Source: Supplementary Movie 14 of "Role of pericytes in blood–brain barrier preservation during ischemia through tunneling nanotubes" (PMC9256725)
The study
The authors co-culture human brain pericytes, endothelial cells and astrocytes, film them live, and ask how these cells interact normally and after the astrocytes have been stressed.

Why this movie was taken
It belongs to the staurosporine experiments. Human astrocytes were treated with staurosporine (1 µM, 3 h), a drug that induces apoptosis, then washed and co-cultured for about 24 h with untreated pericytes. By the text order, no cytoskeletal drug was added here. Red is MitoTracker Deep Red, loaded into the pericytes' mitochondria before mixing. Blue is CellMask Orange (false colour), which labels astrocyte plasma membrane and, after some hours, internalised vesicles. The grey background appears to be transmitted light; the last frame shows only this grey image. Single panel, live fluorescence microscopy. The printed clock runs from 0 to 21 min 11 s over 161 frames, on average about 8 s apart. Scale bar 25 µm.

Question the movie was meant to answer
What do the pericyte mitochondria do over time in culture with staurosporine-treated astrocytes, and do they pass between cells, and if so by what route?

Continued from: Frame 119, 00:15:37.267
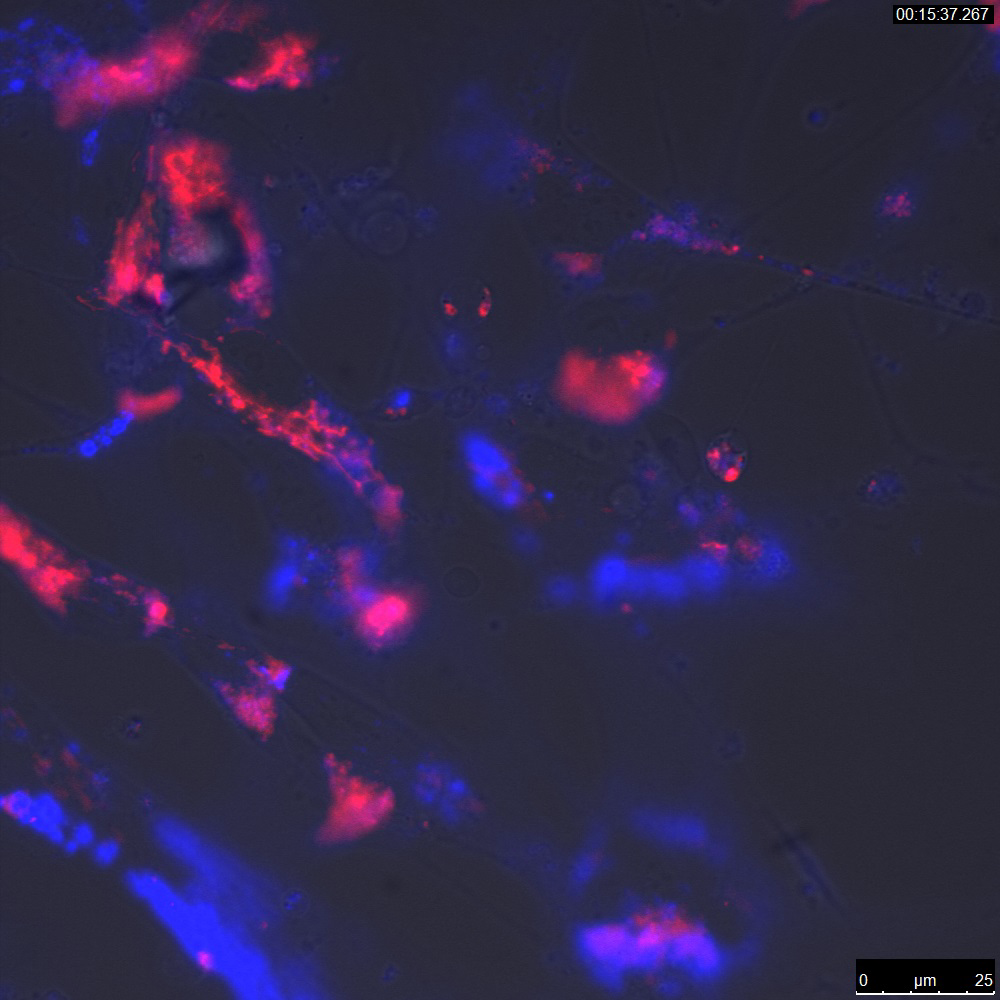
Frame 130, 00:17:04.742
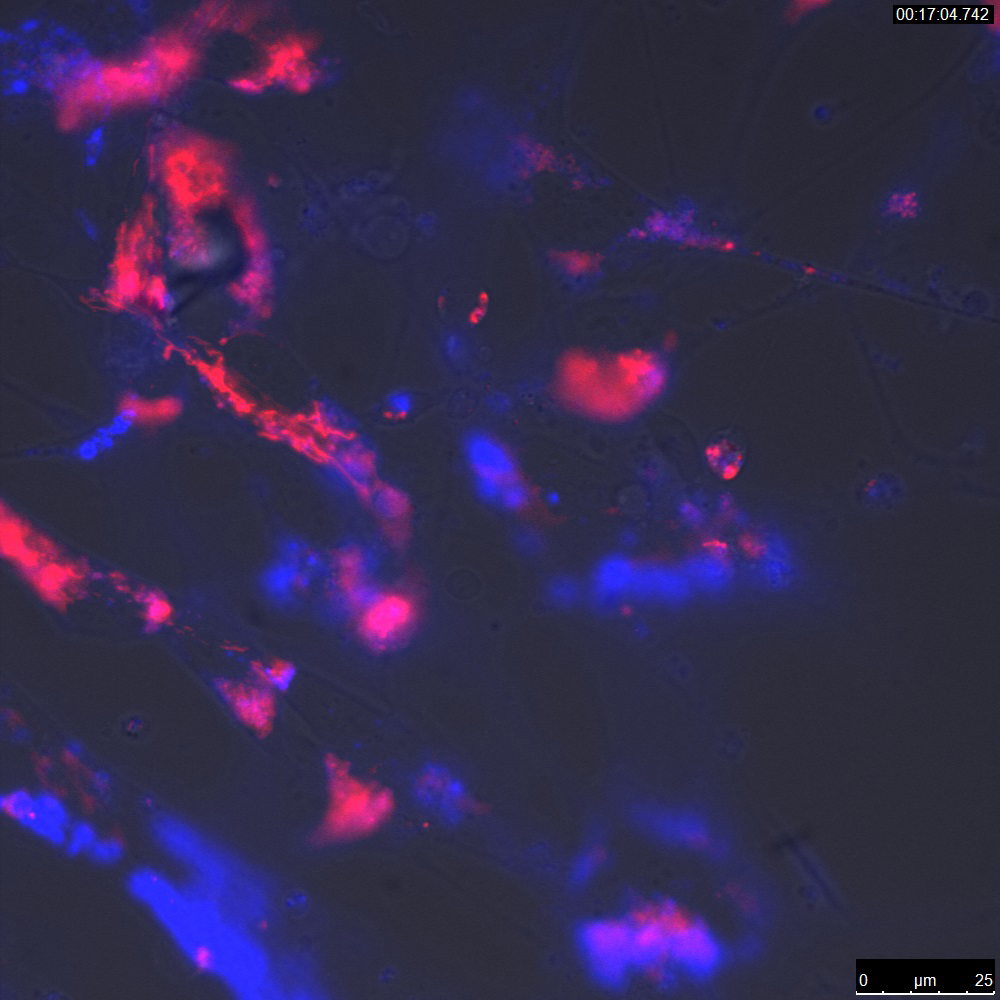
The long pericyte's mitochondria remain continuous toward its tip, which weakens the earlier idea that the outer segment had detached. Threads again run lengthwise from the mesh, and the faint segment now resolves as signal bordering a rounded compartment about 5 µm across, with weaker signal some 5 µm farther out. The pericyte may be shifting mitochondria and vacuoles outward, but the gradual return could also be the tip coming back into focus.

In the other fine process, the remaining dots stay within about 1 µm of their places, as expected of tethered organelles; they are not travelling to a recipient. In the possible bridge to the dual-labelled cell, the largest mitochondrion sharpens into a short thread and moves about 2 µm toward that cell in 87 s. The cells on either side shift by less than 1 µm, so a slow, directed advance along the strand has probably begun.

The rounded body and its two MitoTracker-positive masses shift about 2 µm together while one mass narrows and fades, which suits a tumbling vesicle or apoptotic body better than track-guided cargo. MitoTracker also persists at the edge of the small CellMask-bearing body, but no mitochondrion visibly crosses between cells.

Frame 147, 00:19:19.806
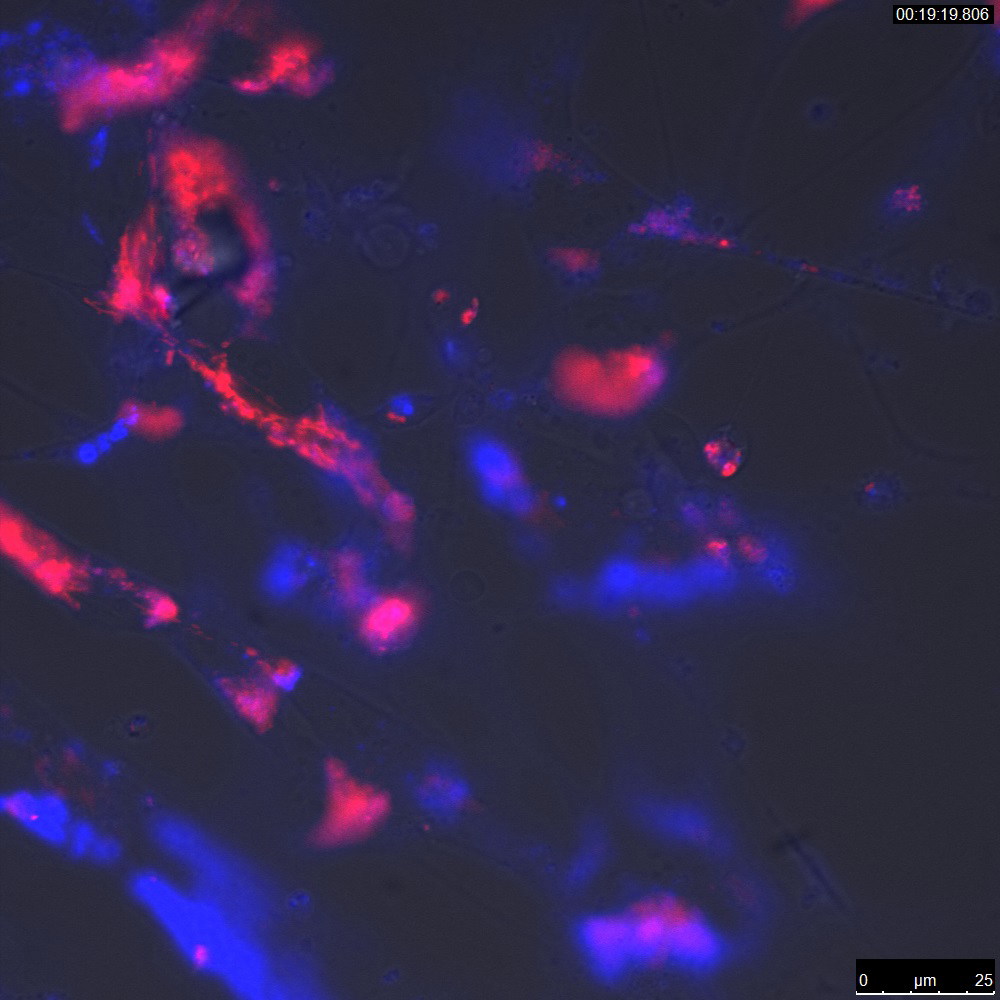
A mitochondrion in the possible bridge between the bright pericyte and the dual-labelled cell advances steadily toward that cell. Followed through the interval, the same short thread shortens to a compact spot and moves about 3 µm in 2 min 15 s, at least 2 µm of it beyond the shift of the cells on either side. Its speed, about 1.4 µm/min or 24 nm/s, is close to the mean of 17.5 nm/s reported in nanotubes between heart cells (PMC5833423). A small CellMask-bearing vesicle keeps pace beside it, which favours real transport over a different organelle coming into focus. The spot is still separate from the dual-labelled cell's main mitochondrial mass, and neither entry nor membrane continuity is visible.

The long pericyte keeps its mitochondrial mesh. Its terminal compartment lies about 1 µm farther out, no more than the drift, so this gives scant support to outward transport. In the other fine process, the remaining dots hold place and dim.

The two masses in the mobile rounded body turn and change brightness without following a path. A separate round body, whose rim shows in transmitted light, holds several MitoTracker spots that rearrange slightly inside it, as expected of an apoptotic body or large vesicle. It stays put, so it could be a vehicle for transfer, but it is not seen being taken up.

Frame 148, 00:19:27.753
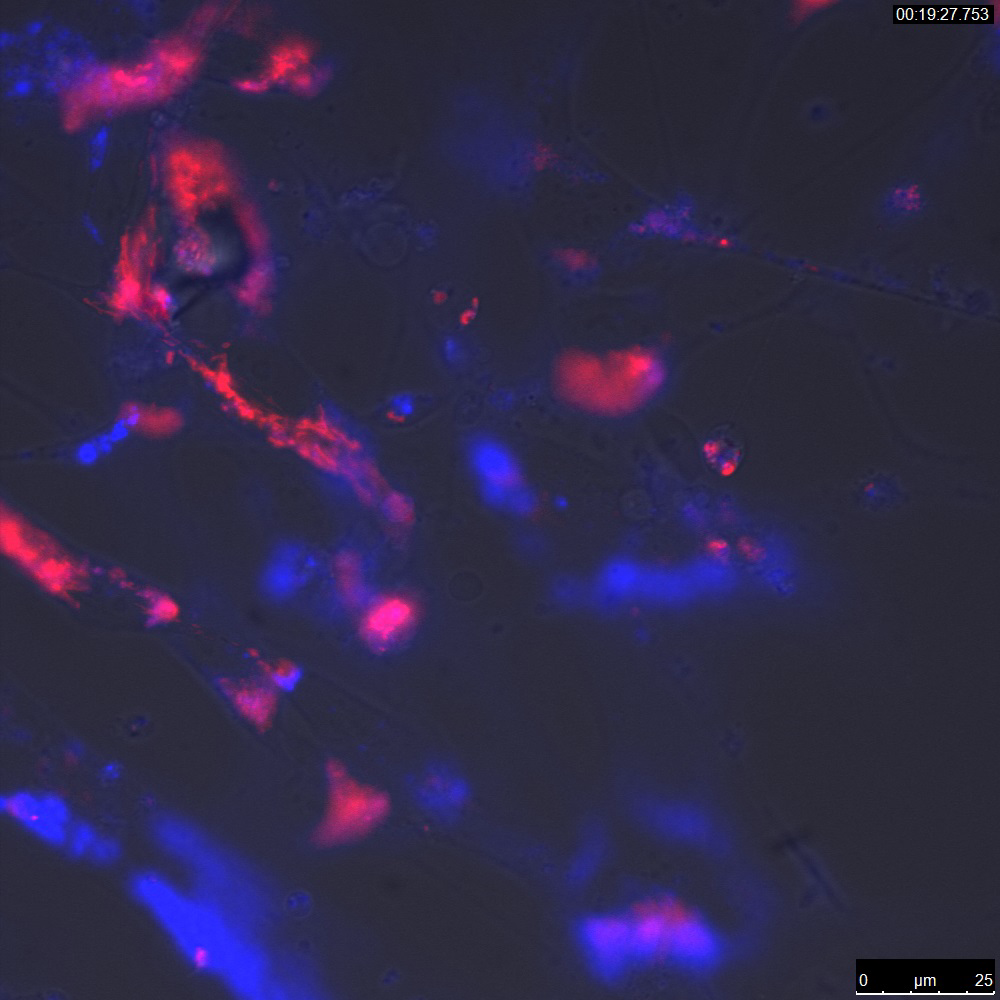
Mitochondria in the long pericyte and in the other fine processes essentially hold their places over these 8 s. A mitochondrion moving at the 0.3–0.4 µm/s estimated at the start of the movie would have covered about 2–3 µm in this time, yet none that can be matched between the two frames does so. Even the small mitochondria lying apart from the long pericyte's main file stay put. Most are therefore probably paused or tethered at this moment, though so short an interval could simply fall between runs.

The spot in the possible bridge shifts by less than 1 µm. At its recent speed of about 1.4 µm/min it would cover only about 0.2 µm, so this interval neither confirms nor interrupts its slow approach to the dual-labelled cell, and entry is not seen. The masses in the mobile rounded body again change shape and brightness in place, and the spots in the other round body shift only slightly. Slight dimming elsewhere suits a small focus change. No mitochondrion visibly crosses between cells.

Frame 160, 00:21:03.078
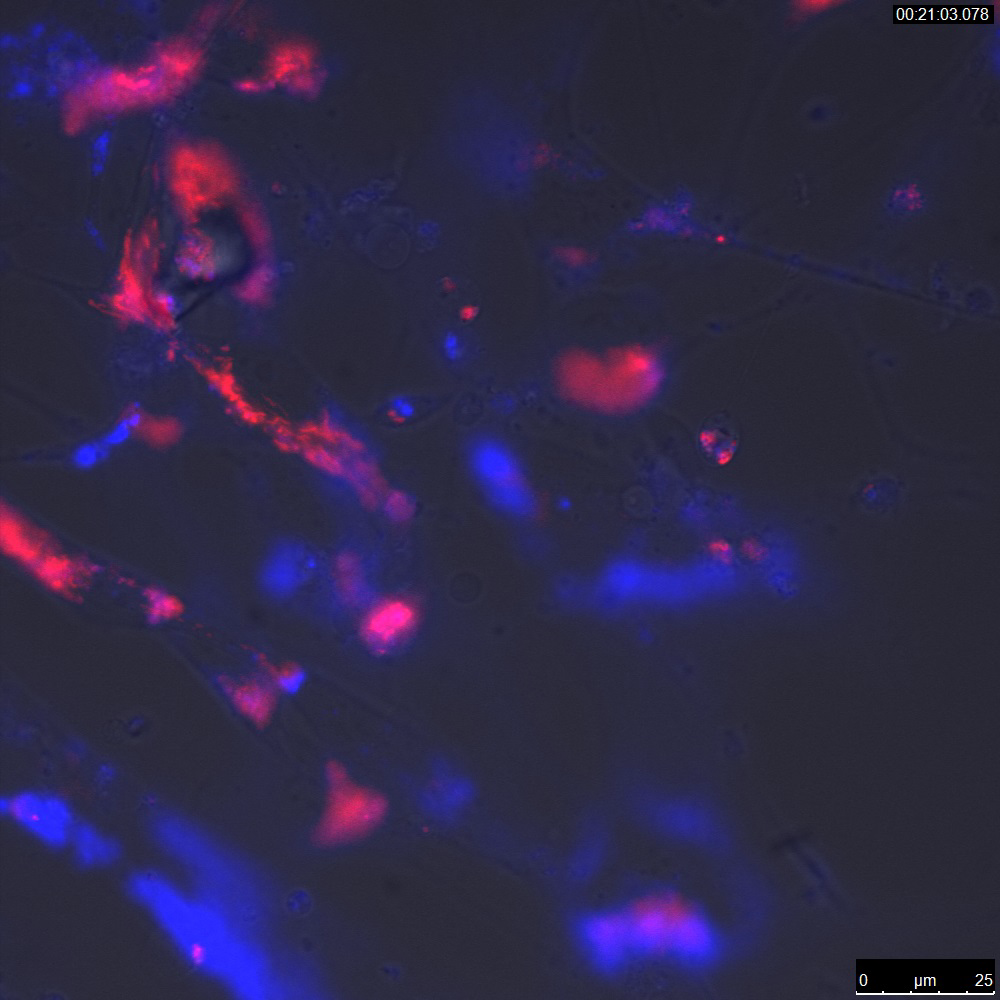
The mitochondrion in the possible bridge comes to lie end to end with the dual-labelled cell's own network. Within about 20 s the gap between the spot and a MitoTracker-positive arm of that cell largely fills, and for most of the interval spot and arm form one nearly continuous thread. The spot itself advances about 1 µm at first, and signal at the end lies closer still to the cell. This is the movie's nearest approach to transfer. However, the arm was already there, and end-to-end contact, overlap at different depths and true passage into the cell look alike at this resolution. A CellMask-bearing vesicle remains beside the spot.

The long pericyte keeps its mitochondria in place and only rearranges them locally. Over 95 s, even brief runs at the early speed would have been obvious, so this supports pausing or tethering better than the previous 8 s could.

Rounded bodies are also mobile. In one, the curved mass becomes compact and its fainter partner shifts about 2–3 µm inside the shared outline, as expected of mitochondrial remnants turning in a vesicle or apoptotic body. The other moves about 2 µm as its spots rearrange. No cell is seen engulfing either. Both tunnel-like and vesicular routes therefore remain possible, and the former has gained some support, but neither is shown completing transfer.

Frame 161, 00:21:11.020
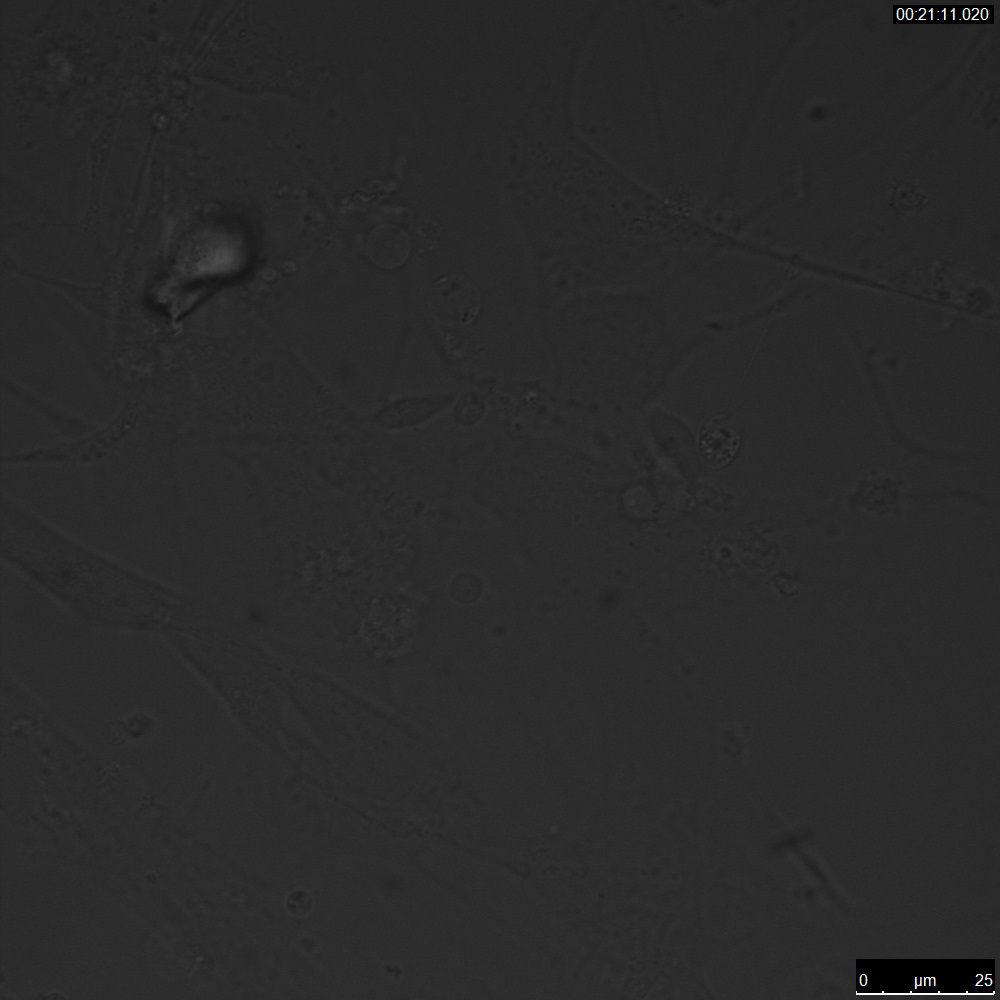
The cells show no visible structural change over these 8 s. MitoTracker and CellMask are simply not displayed here, so their absence says nothing about mitochondrial depolarisation or loss. Transmitted light shows spread, attached cells alongside rounded, granular bodies, as expected of a partly stressed culture.

The rounded body that carried two mitochondrial masses keeps its single outline, about 8–10 µm across, which favours an apoptotic body or large vesicle over free debris. The other granular body stays in place, with neither visibly engulfed.

Where the possible bridge lay, the bright pericyte narrows into a fine strand with dark granules along the course its mitochondria had taken toward the dual-labelled cell. A broader cell edge diverges from the same point. The mitochondria may therefore have been inside a thin extension of the pericyte, or in a spread or overlapping cell beneath it, so a nanotube is possible but not established.

Overall, the movie supports run-and-pause mitochondrial movement within pericytes, and a slow advance of one mitochondrion along a fine strand to the edge of a dual-labelled cell's network. Mixed-label cells are compatible with earlier transfer, possibly in vesicles, but no completed crossing was seen and the route stays open.

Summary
Pericytes keep most MitoTracker-labelled mitochondria in dense networks around the nucleus and send some, in single file, into a thin process. At 0:00 the long pericyte's file points toward a CellMask-rich cell that already contains MitoTracker-positive mitochondria. Small mitochondria there step inward (0:00–0:07), a rod creeps about 2 µm outward (by 2:46), and only its inner knot then shifts about 3 µm inward (5:25–7:00); the rest fades in place. Motors on microtubules, interrupted by tethering, would explain this, but neither was labelled. From about 10:10 to 15:13 mitochondria drape around rounded, CellMask-bearing compartments. Late on, a mitochondrion between a bright pericyte and a dual-labelled cell advances about 5 µm toward that cell (15:37–19:28) and comes to lie end to end with its network.

Rounded bodies carrying MitoTracker persist throughout. One, about 9 µm wide with two mitochondrial masses, is outlined from 0:00 and ends about 9 µm away. The astrocyte vesicles blur progressively from about 4 min while rounded bodies stay sharp, so the long pericyte's distal file, and any delivery through it, left focus. Cells remain attached at 21:11.

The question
The movie answers this partly. Pericyte mitochondria move intermittently and in both directions, by a few micrometres at a time, and otherwise hold position or rearrange locally. Completed passage between cells is not shown. MitoTracker-positive threads lie among astrocyte vesicles at 0:00, compatible with transfer before filming, but overlap, dye leakage or pericyte uptake of CellMask could look the same. The best candidate for a tunnel-like route is the strand between the bright pericyte and the dual-labelled cell: one mitochondrion moves along it at about 1.4 µm/min, similar to speeds in nanotubes between heart cells (PMC5833423), and its signal meets the cell's network by about 20:00. Entry, membrane continuity and the recipient's identity are unresolved. In another fine process, the leading mitochondrion moves a few micrometres outward, away from a dual-labelled cell (5:25–8:04 and again 13:22–15:37), to no visible destination. Vesicular carriage is plausible, but no uptake is seen. The route stays open.

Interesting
1. Two small granular bodies at the right side of the culture, both carrying some MitoTracker from the opening minutes, travel about 10 and 12 µm by 19:19 in different directions, so stage drift cannot explain it. They may be cell fragments or vesicles carried along processes. I am confident of the displacement, but unsure of their identity; focus may account for the early brightening of their mitochondria. Volumetric imaging with membrane and annexin V labels would test this.

2. Mitochondria ring CellMask-bearing compartments in a pericyte (from about 10:10). The pericyte may be engulfing astrocyte membrane, which would be exchange in the opposite direction. Moderate confidence in the rings, low in engulfment. Test with a pericyte membrane reporter, LAMP1 and phagocytosis inhibitors.

3. A CellMask-bearing vesicle accompanies the mitochondrion that advances toward the dual-labelled cell (17:05–21:03). Mitochondria and vesicles may share one track or one carrier. Moderate confidence in the joint movement, because a slanting strand passing through a changing focal plane could add apparent motion; low in transfer. Test with volumetric imaging, a genetically encoded matrix reporter, and actin and tubulin labels.

